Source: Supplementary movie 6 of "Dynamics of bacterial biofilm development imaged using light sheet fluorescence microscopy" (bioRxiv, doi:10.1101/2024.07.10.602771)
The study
The authors grow bacterial biofilms on the inner wall of a clear FEP tube (inner diameter 300 µm) at 37°C under a slow flow of medium. They film them by light sheet microscopy, studying Staphylococcus aureus and Pseudomonas aeruginosa alone, together, or exposed to added substances.

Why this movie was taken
It tests one compound, HQNO, a respiratory toxin made by P. aeruginosa, on an S. aureus-only biofilm. HQNO (150 ng/ml) was added to the MIX6 medium after 20 h of growth. Orange: S. aureus cells expressing mCherry2-L from the capA promoter (the title card writes mCherry in red). Blue: extracellular DNA (POPO-1). Green: the matrix polysaccharide PIA (WGA Alexa Fluor 488). Single panel, opening with a title card; the matching figure uses maximum intensity projections through the whole tube. Images were taken every 30 min; the last frame is marked 48h. No scale bar is visible in the frames supplied; the stated acquisition area is about 373 × 373 µm.

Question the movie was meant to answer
Do the cells, extracellular DNA and PIA of the biofilm change after HQNO is added, and if so how, when and where?

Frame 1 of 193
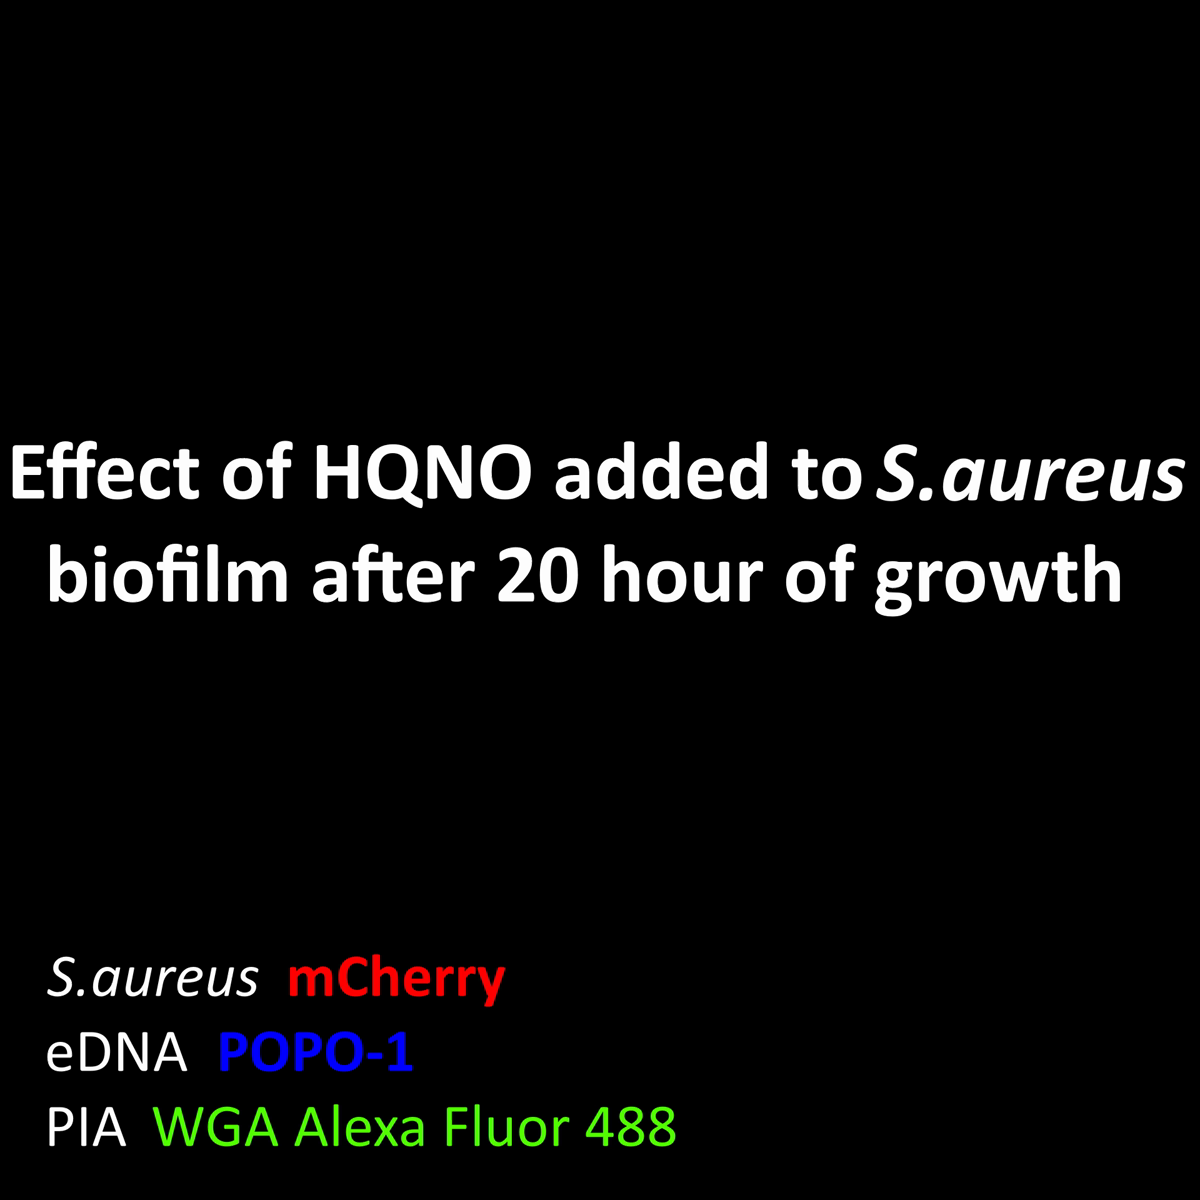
Staphylococcus aureus builds its biofilm by attaching to a surface, dividing into clusters and surrounding itself with matrix. Here that surface is the wall of a perfused tube, where flow brings nutrients and oxygen and can carry loosened cells away. Two matrix polymers are followed. PIA, a positively charged N-acetylglucosamine polymer, sticks cells together, and extracellular DNA, released largely by lysing cells, can bind to it and to proteins. WGA reports PIA but can also bind cell-wall sugars, while POPO-1 may also stain dead, leaky cells. The mCherry2-L signal reflects both cell abundance and capA promoter activity, so dimming need not mean cell loss.

HQNO, a quinolone N-oxide, blocks quinone-dependent electron transport. In other work it pushes S. aureus towards fermentation and slow growth, and impaired respiration can trigger autolysis with DNA release; low oxygen can raise PIA production. The experiment asks whether a biofilm established for 20 h reacts by losing cells, shedding DNA or remodelling its polysaccharide.

The biofilm's present state is unknown, because this opening frame is only a title card naming the treatment and three reporters. It gives no baseline for cells, DNA or PIA, and no response can be judged yet.

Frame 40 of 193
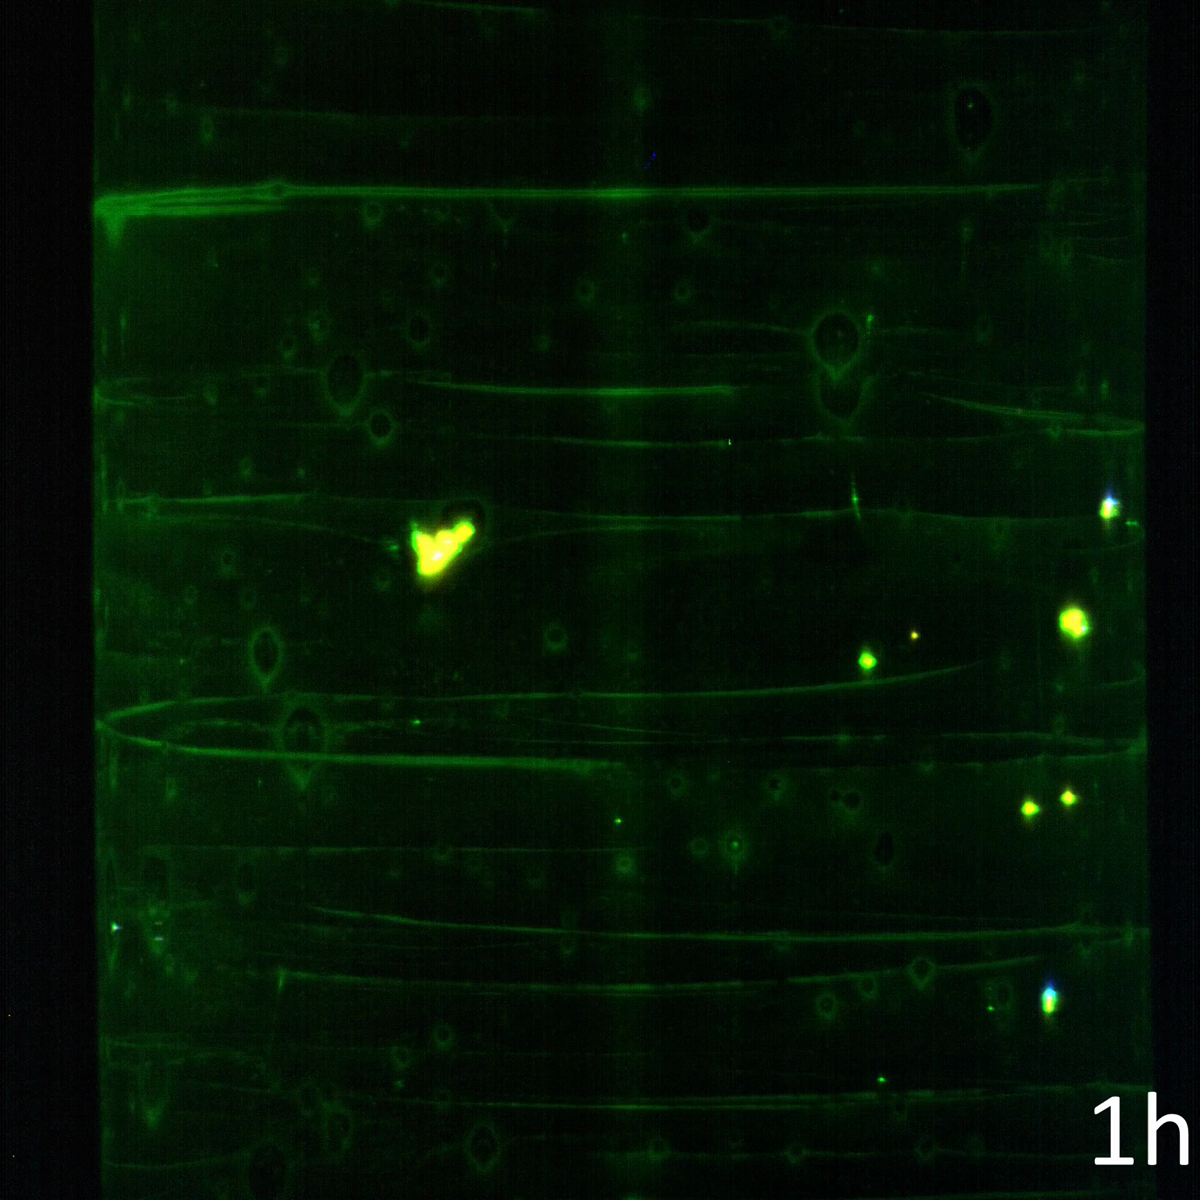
*Staphylococcus aureus* is at the colonisation stage. A few separate clusters lie against a mostly bare tube wall, and if the 1 h clock counts growth time, HQNO is still about 19 h away. This is therefore an untreated starting point.

The largest cluster spans roughly 20 µm, too many cells to come from one founder in an hour at typical doubling times. It probably settled as a ready-made clump, or grew during seeding before the clock started. mCherry2-L and WGA overlap in the clusters, so the cells carry PIA or WGA-binding cell-wall sugars; this early, the wall sugars could account for much of it. POPO-1 is clear at only a few small spots, suggesting local DNA release or dead cells.

The faint WGA lines and rings across the wall lack mCherry2-L, so they are probably lectin bound to surface flaws or an adsorbed medium film, and should not be counted as biofilm PIA.

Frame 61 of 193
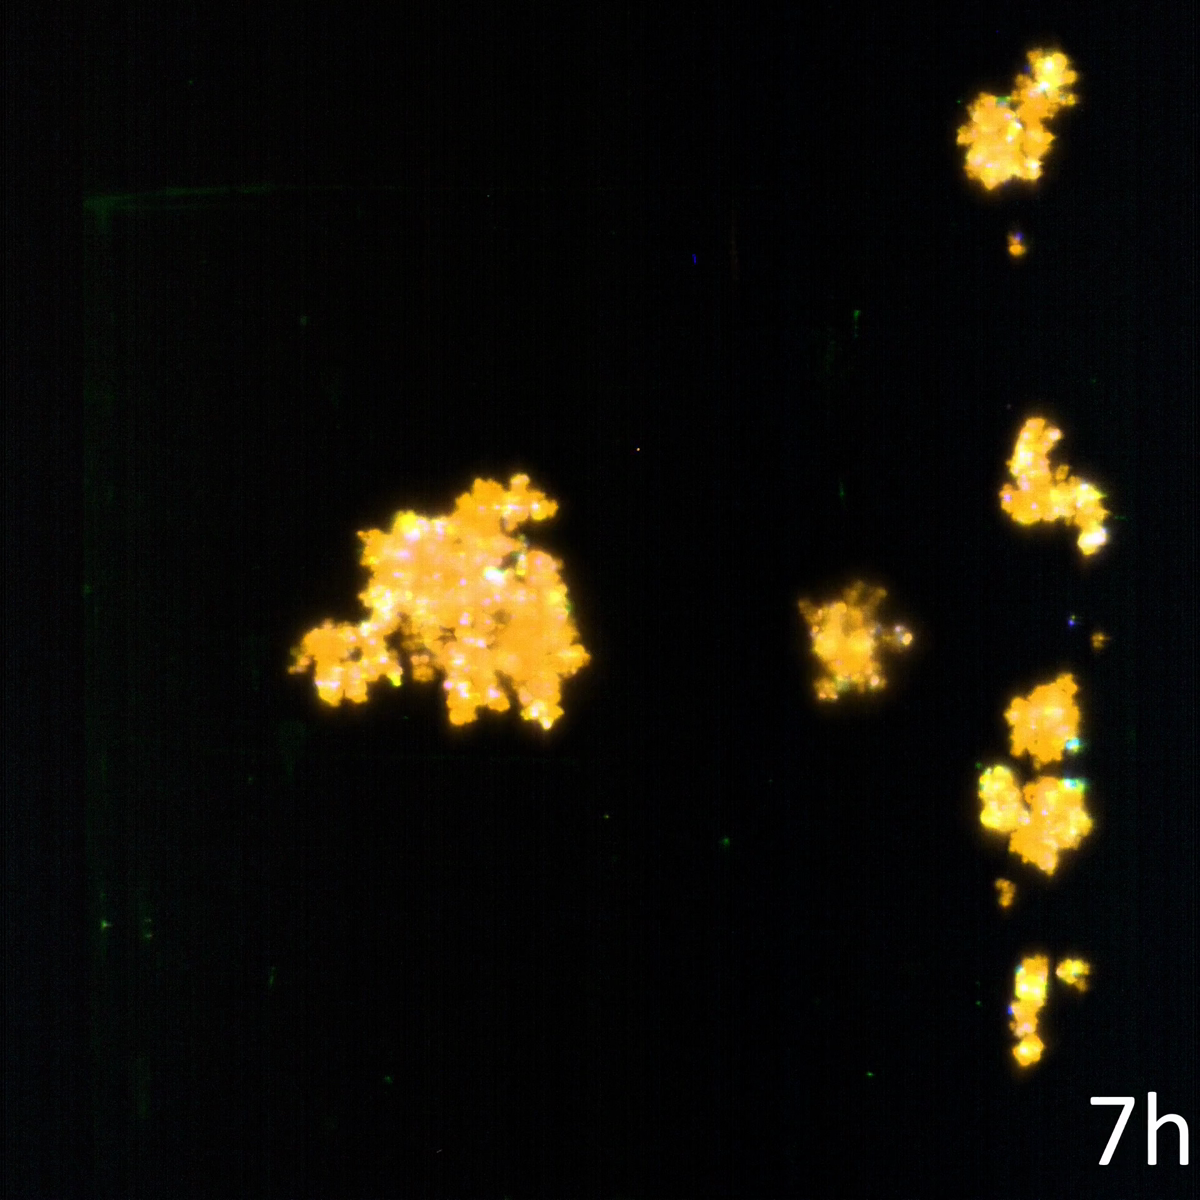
*Staphylococcus aureus* is now growing by division inside its attached clusters. Every settled group enlarges, and the largest goes from about 20 to 90 µm across, modestly until 3 h and faster afterwards. Its lobed, grape-like edge fits cocci that divide in successive planes and stay stuck together. The wall between colonies stays almost bare, so cells are being retained more than they spread.

Recruitment contributes too. Between 4 and 5 h a sizeable clump appears near the wall and the main colony gains a side arm, both probably captured from the flow. A streak stretched along the tube at 5 h, gone by 6 h, is probably a clump drifting past during the scan.

mCherry2-L increasingly dominates WGA, suggesting that cell mass or capA activity outpaces bound lectin. The fading wall signal may partly reflect display scaling, so it does not show PIA loss. POPO-1 patches are most extensive at 4–6 h and more punctate by 7 h, consistent with local lysis or DNA release before any HQNO.

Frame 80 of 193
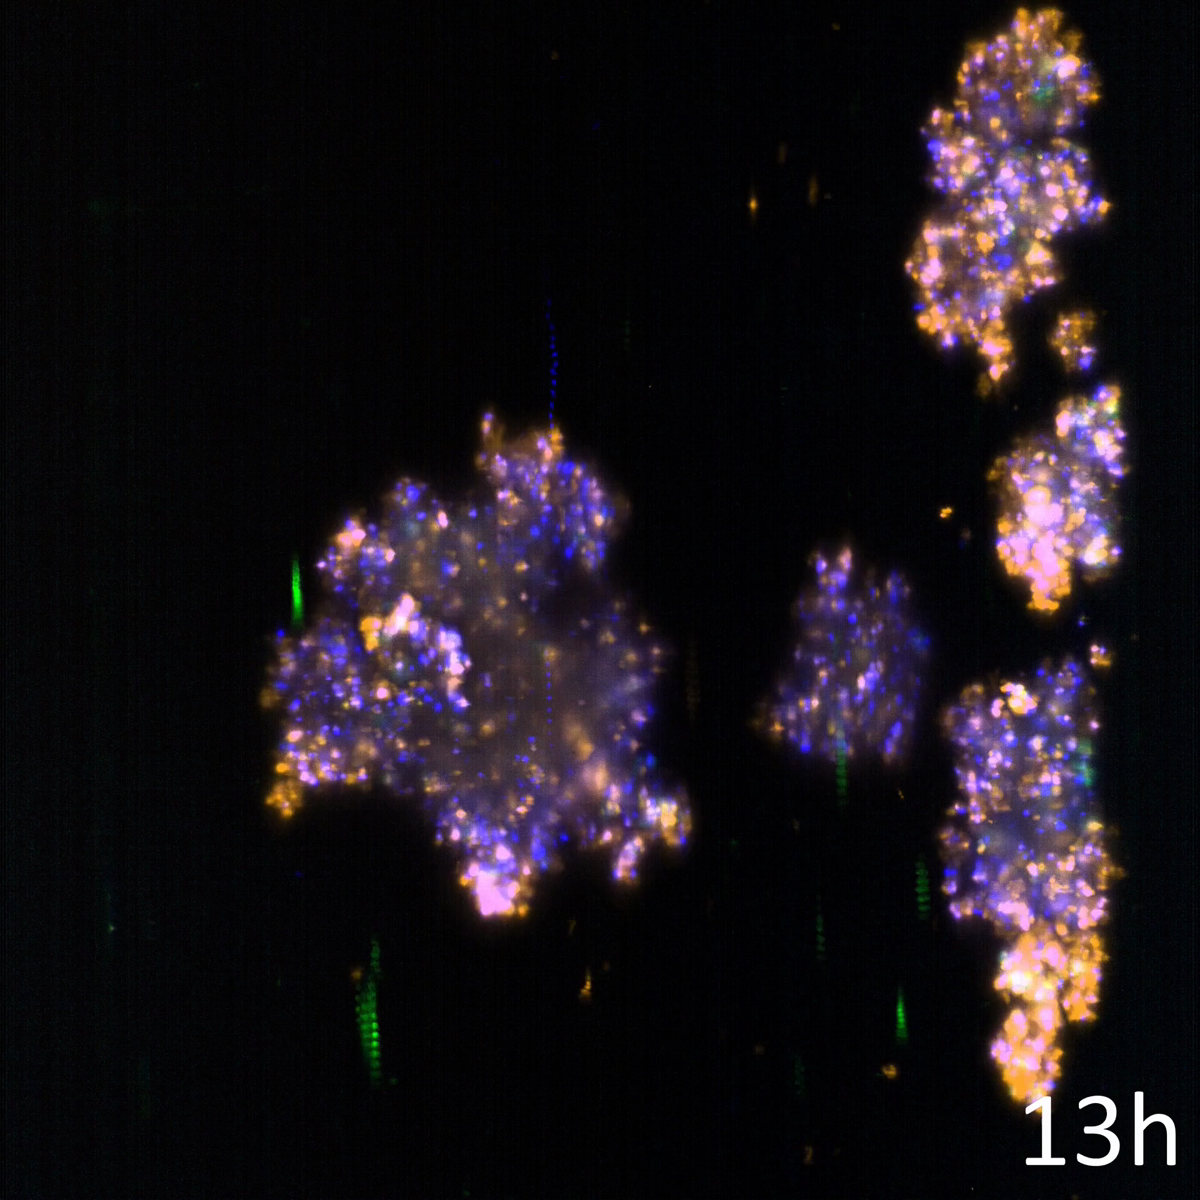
*Staphylococcus aureus* is still accumulating, but its colonies are becoming heterogeneous and richer in exposed DNA, all before HQNO. The main colony grows from about 90 to 130 µm across the tube and 80 to 160 µm along it, while several wall colonies enlarge until they meet.

From 9 h, mCherry2-L breaks up into bright spots over a dim interior. Cell loss is not the obvious cause, since colony outlines keep expanding. Crowded cells probably lower capA expression or run short of the oxygen mCherry needs to mature; scattering in thick colonies may add to this. Display scaling alone cannot explain it, because the lowest wall colony stays bright beside dim neighbours.

POPO-1 spots multiply from about 10 h and increase sharply between 12 and 13 h in nearly every colony, suggesting autolysis of scattered cells, with the DNA held locally. PIA shows no comparable rise. The WGA streaks at 13 h lie outside the colonies and are probably lectin-bound material drifting past.

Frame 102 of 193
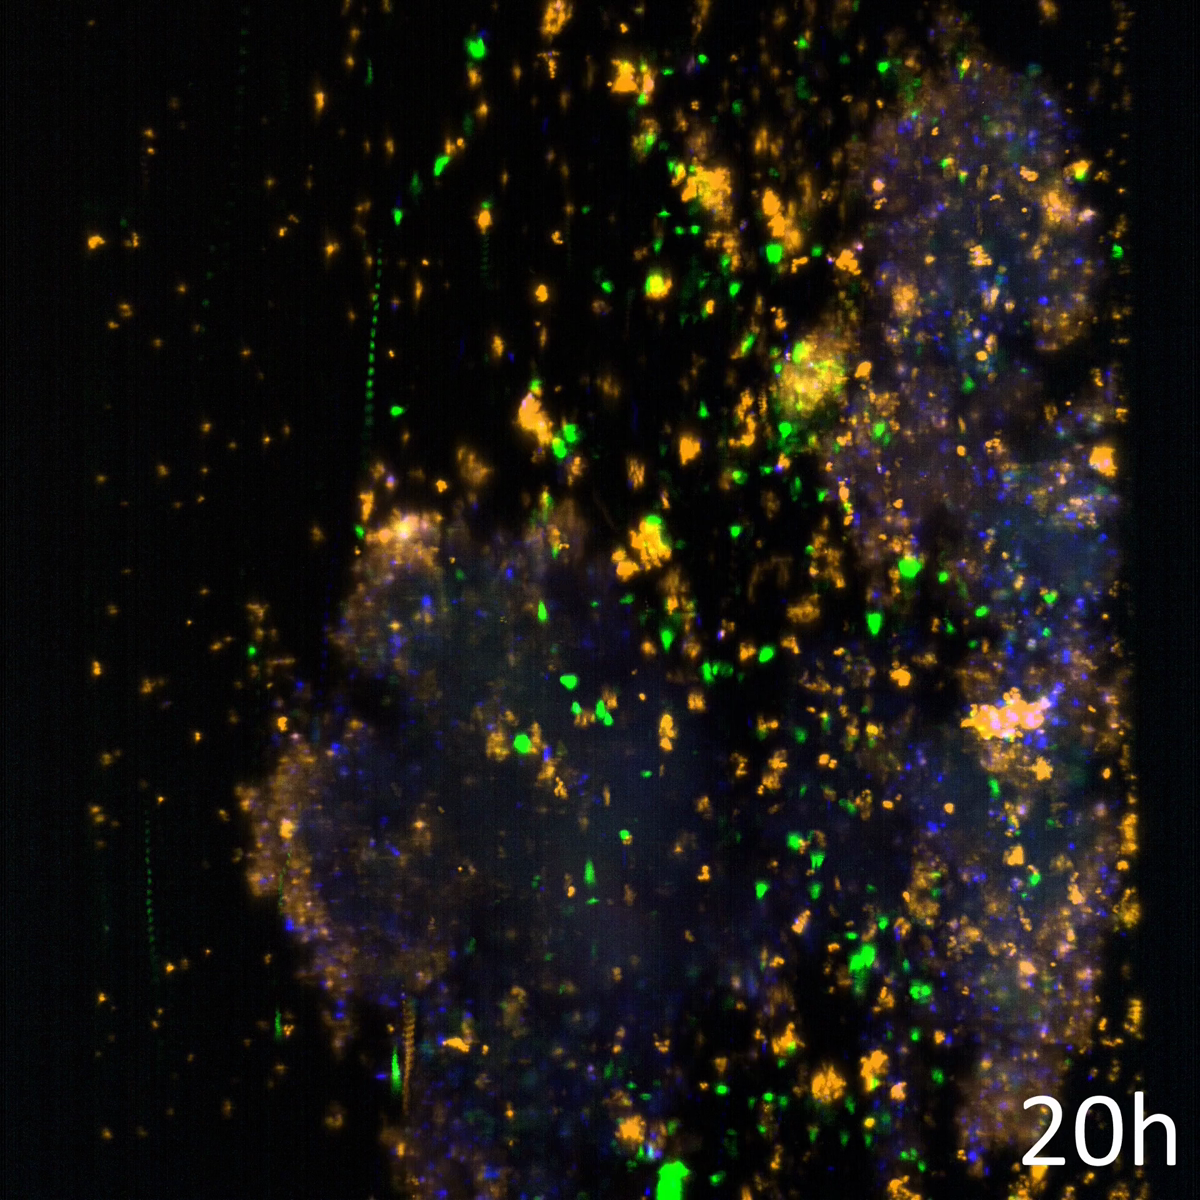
*Staphylococcus aureus* has shifted from enlarging a few compact colonies to also seeding the surface between them, just as HQNO is due. Within half an hour at 15 h all its colonies are displaced at once. The main colony's open-wall edge jumps about 25 µm upstream and its trailing lobe about 50 µm, a middle colony now bridges toward the wall, and the upper wall colony deforms. The lobe is out again by 16 h and the edge creeps back downstream. Division is far too slow; matrix-bound colonies recoiling elastically as drag eased fits, so flow was probably interrupted. By 20 h the main colony exceeds 200 µm along the tube, and neighbouring masses have nearly merged.

From 17 h, and fastest after 18 h, small mCherry2-L-bright clumps multiply in the gaps. They are probably shed cells or clumps recaptured from the flow and then growing, and their brightness fits good oxygen and nutrient access. Compact WGA-positive bodies without mCherry2-L appear alongside them: shed PIA, non-expressing cells or lectin aggregates.

POPO-1 dominates the colonies at 15–17 h, then weakens by 20 h. Nuclease activity or washout could remove DNA, but bleaching, scattering or display scaling could also contribute. These changes largely precede HQNO, so they form its baseline.

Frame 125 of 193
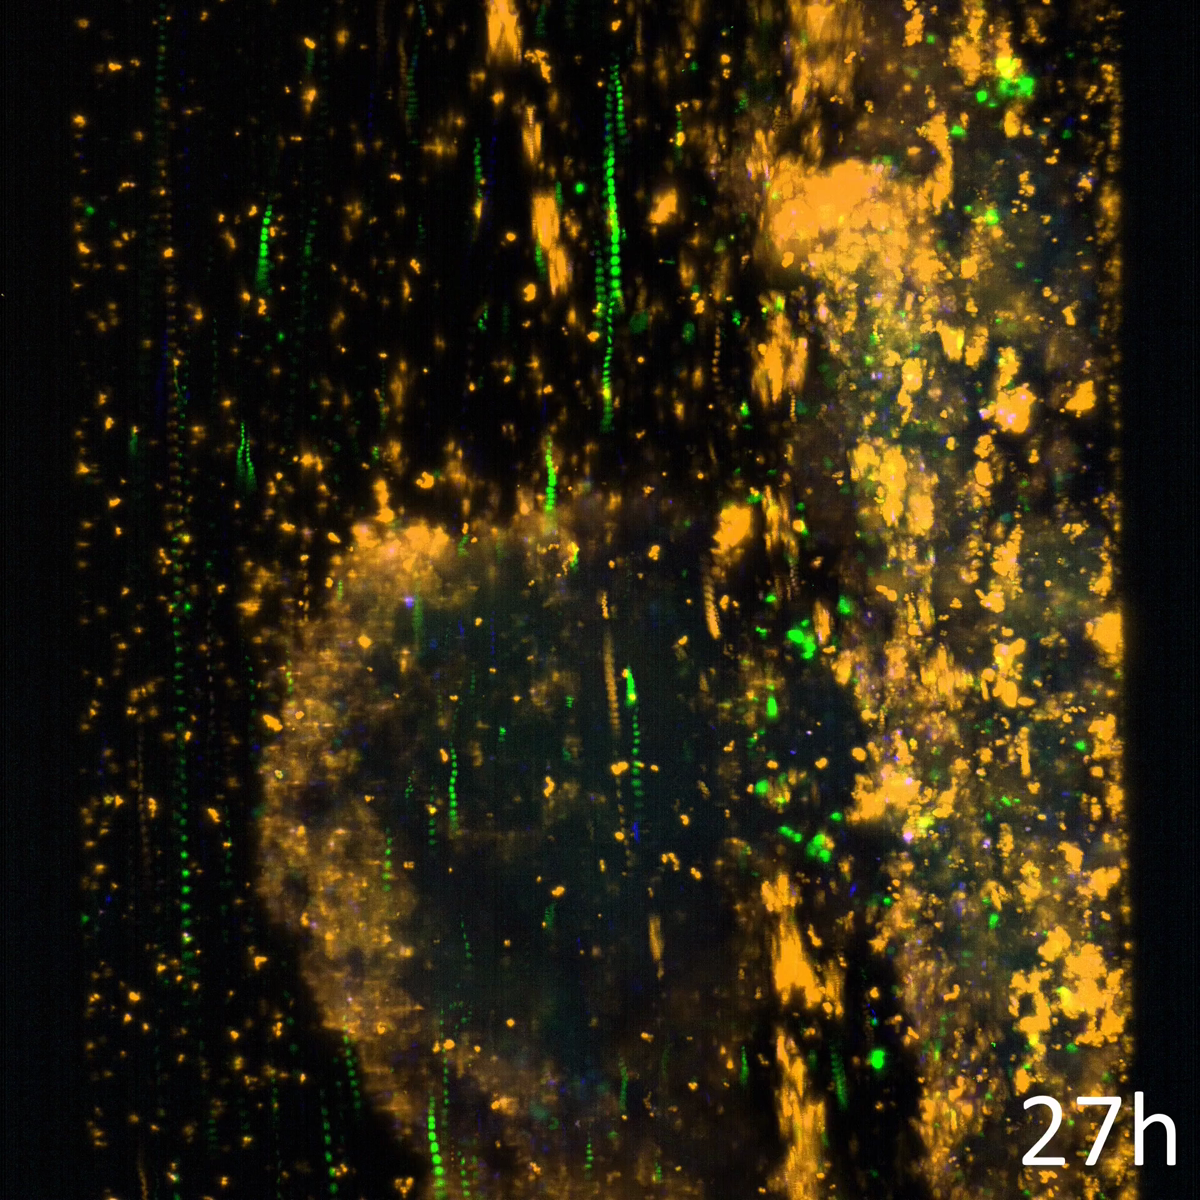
*Staphylococcus aureus* keeps accumulating through about 7 h of HQNO, mostly as young clumps and streamers rather than by expansion of the old colonies. Small clumps on the open wall roughly triple, and nearly all hold position between time points, so they are attached. The old colonies are less steady. At 21 h the main colony's edge jumps about 25–40 µm upstream and returns half an hour later, and late in 26 h the colony deforms again. Both resemble the elastic recoil at 15 h.

From late 24 h a column lies over the main colony, dim in mCherry2-L and speckled with WGA and POPO-1, so it is probably older biofilm torn loose upstream. It lies along the flank early in 26 h, is gone half an hour later, and by 27 h bright masses overlie the wall colony. Division is too slow for this; loosely held streamers are probably bending and detaching.

Rising mCherry2-L argues against rapid, widespread killing. HQNO could also spare oxygen for mCherry maturation or alter capA activity, but the main colony's core stays dim while its rim brightens.

POPO-1 falls further, mostly by 23 h, so no sustained DNA burst appears. The decline began before HQNO, and the study's untreated tube shows a similar fall between about 12 and 18 h, so it need not be a toxin effect. Compact WGA bodies become fewer, and the dashed WGA tracks, densest at 26 h, are probably particles moving during the scan.

